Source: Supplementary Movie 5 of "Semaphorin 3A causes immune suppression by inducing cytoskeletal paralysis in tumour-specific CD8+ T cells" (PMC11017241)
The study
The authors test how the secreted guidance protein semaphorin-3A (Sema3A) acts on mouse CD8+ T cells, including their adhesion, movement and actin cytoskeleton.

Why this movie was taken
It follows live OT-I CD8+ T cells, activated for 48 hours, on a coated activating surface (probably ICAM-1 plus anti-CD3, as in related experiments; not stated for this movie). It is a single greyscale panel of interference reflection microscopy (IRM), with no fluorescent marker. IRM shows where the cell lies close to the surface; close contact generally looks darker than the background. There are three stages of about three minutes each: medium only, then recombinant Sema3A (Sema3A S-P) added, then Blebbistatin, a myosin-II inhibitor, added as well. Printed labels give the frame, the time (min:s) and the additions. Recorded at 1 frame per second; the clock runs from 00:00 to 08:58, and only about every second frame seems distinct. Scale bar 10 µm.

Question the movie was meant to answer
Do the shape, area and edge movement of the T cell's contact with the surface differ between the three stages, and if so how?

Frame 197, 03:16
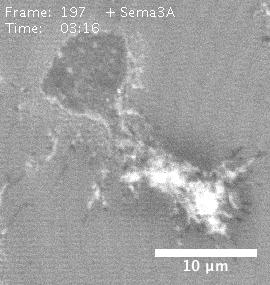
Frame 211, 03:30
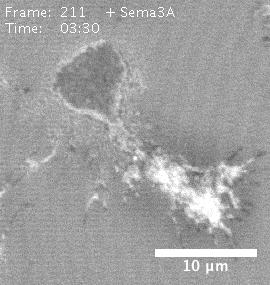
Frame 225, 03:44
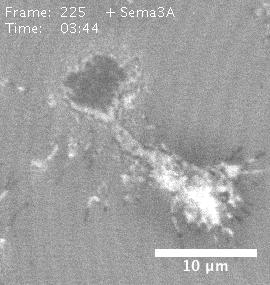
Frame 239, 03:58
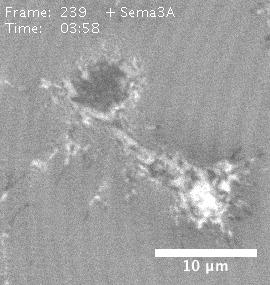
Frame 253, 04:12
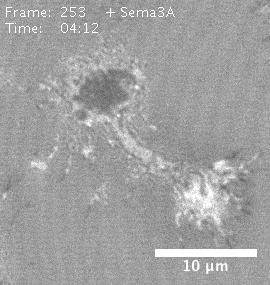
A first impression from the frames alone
A small Sema3A-resistant adhesive core survives, tightens, and then becomes the origin of re-spreading. Seen: contact falls fast from the edge, then slows to a persistent core of about 10 µm² (3-3.5 µm across) that darkens rather than pales, and contact later enlarges from this same core. If Sema3A weakened all adhesion equally, full release or general fading would be expected. Inference: two adhesion classes may coexist, a labile peripheral one (probably LFA-1) and a resistant central one (perhaps TCR/anti-CD3 bonds, if that ligand is on this surface). A falling contractile load as the cell rounds would be an alternative.

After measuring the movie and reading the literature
Shrunken T-cell contact slides rather than holding fast
In the one T cell that can be followed, the small patch of close contact left after the repellent protein Sema3A is added slides about 2.5 µm toward the cell's tail, back onto ground it had just let go, so it is not a fixed set of resistant bonds, and much of its apparent darkening follows its size and is probably an effect of image filtering.

First, what cannot be tested: this is one cell, without raw images and without any receptor or myosin signal, so the cause is inferred.

After Sema3A the cell withdraws most of its close contact, from 87-110 µm² by hand outline to 6-10 µm² late in the stage, depending on threshold. A dark patch never disappears, and contact later grows out from it continuously. The decline is fast and then slow but stepwise, and a plateau model is hardly better than a single exponential.

The inferred resistant core does not hold. If fixed bonds survived, the patch should stay over them. It slides about 2.5 µm toward the tail, more than its radius, under all four threshold rules, while substrate marks stay within about 0.3 µm. Half of the late patch lies outside the contact of frames 209-214, and all of that ground had been in contact before the drug, was lifted, and was regained. Only 2.7 µm² stays dark throughout, so a very small fixed core is not excluded.

The paper also weakens the anti-CD3 idea. In its Fig. 3, on ICAM-1 and CXCL12 without anti-CD3, cells with Sema3A still keep roughly 30-40 µm² of contact and do not visibly detach without flow. That assay resolves no core.

The 'tightening' is doubtful. Darkness mostly follows patch size, and a shadow beside the bright tail suggests high-pass filtering, which in simulation deepens a small patch two- to threefold. Against this, the measured ratio is about four, the smallest patches are 4-6 levels darker under Sema3A than under Blebbistatin, and small contacts in the coarse Movies 1 and 2 are not darker. Some real change may remain.

Re-spreading is lopsided: about 45 of 59 µm² appears right, upper right and up. The patch is a starting contact, not a centre of growth.

The simplest account is myosin-driven rounding of a tail-tethered cell on a small, shifting contact. Movie 6, with Blebbistatin first, shows no collapse in its one cell, though Fig. 5i shows a modest mean fall. Two cropped neighbours show no core at all.

The paper reports the collapse and rescue, and Fig. 5h plots a persisting reduced area in 27 cells. Residual adhesions that guide re-spreading are known from rounding HeLa cells. What is left is a sliding, re-contacting patch in one cell. The other 26 cells, raw IRM, and TCR or LFA-1 imaging would decide it.

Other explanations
1. Fixed, resistant TCR/anti-CD3 centre with labile LFA-1 rim (the reader's inference), ~0.05. For: a patch never vanishes; 2.7 µm² is dark in every frame 216-360, so a very small fixed core is not excluded. Against: the patch slides and half its ground is regained ground. Fig. 3a,b,g is close to the reader's own refuting test: on ICAM-1/CXCL12, with no anti-CD3, Sema3A-exposed cells still keep ~30-40 µm² mean contact and none visibly detach without flow. This shows that residual contact does not require anti-CD3, though there Sema3A was on or in a different preparation and no compact core is resolved.
2. Bonds that constantly re-form under the rounded body, of any receptor: compatible with sliding, untested, overlaps with the best explanation; ~0.15 as the main point.
3. Passive resting of a rounded, non-adherent cell, ~0.1. For: shifting outline. Against: low fluctuation in the patch (2.9 vs 2.3 background, 5.6 halo); Fig. 3g shows cells held at low flow, on a different surface.
4. Spontaneous behaviour unrelated to the drugs, ~0.05. Against: 27-cell mean follows the same sequence. No vehicle-addition control for this movie was seen.
5. Artefact: applies to darkness, not to the patch or its motion.

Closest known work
Nearest: PMC11017241 (source, passages and figures opened): same collapse, low persisting area and Blebbistatin rescue. Left as new: only the sliding and re-contact of the residual patch, in 1 cell.
PMC10165398 (opened, passages): HeLa cells round by actomyosin after partial de-adhesion; says mitotic cells keep some adhesions to guide re-spreading. Same idea; differs in cell, trigger and use of paxillin.
PMC7049817 (opened, passages): T cells on anti-CD3/ICAM-1, Blebbistatin promotes polarisation, a precedent for one-sided spreading under this drug; no Sema3A.
PMC5863766 (opened, passages): repellent-driven, myosin-dependent rear retraction in Dictyostelium; analogous asymmetry only.
PMC3421155 and PMC4136924 (abstracts only, not opened): myosin IIA loss increases T-cell spreading and motility; myosin IIa partitions LFA-1 affinity states in migrating T cells.

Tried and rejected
My first report said the patch moved onto ground lost or never touched; the check shows all 5.7 µm² had been in contact at frame 179. Thresholds failed on the pale pre-drug contact. Two-component decay fits were unhelpful. The first drift test failed on a library argument, rerun; its residue region is unreliable at frame 411 (shift 0.5-0.8 µm), so drift is claimed only to frame 358. Depth versus area in Movies 1 and 2 was inconclusive and showed no darker small contacts, which lends no support to a general size effect. Power spectrum and frame-mean tests for filtering were not decisive.

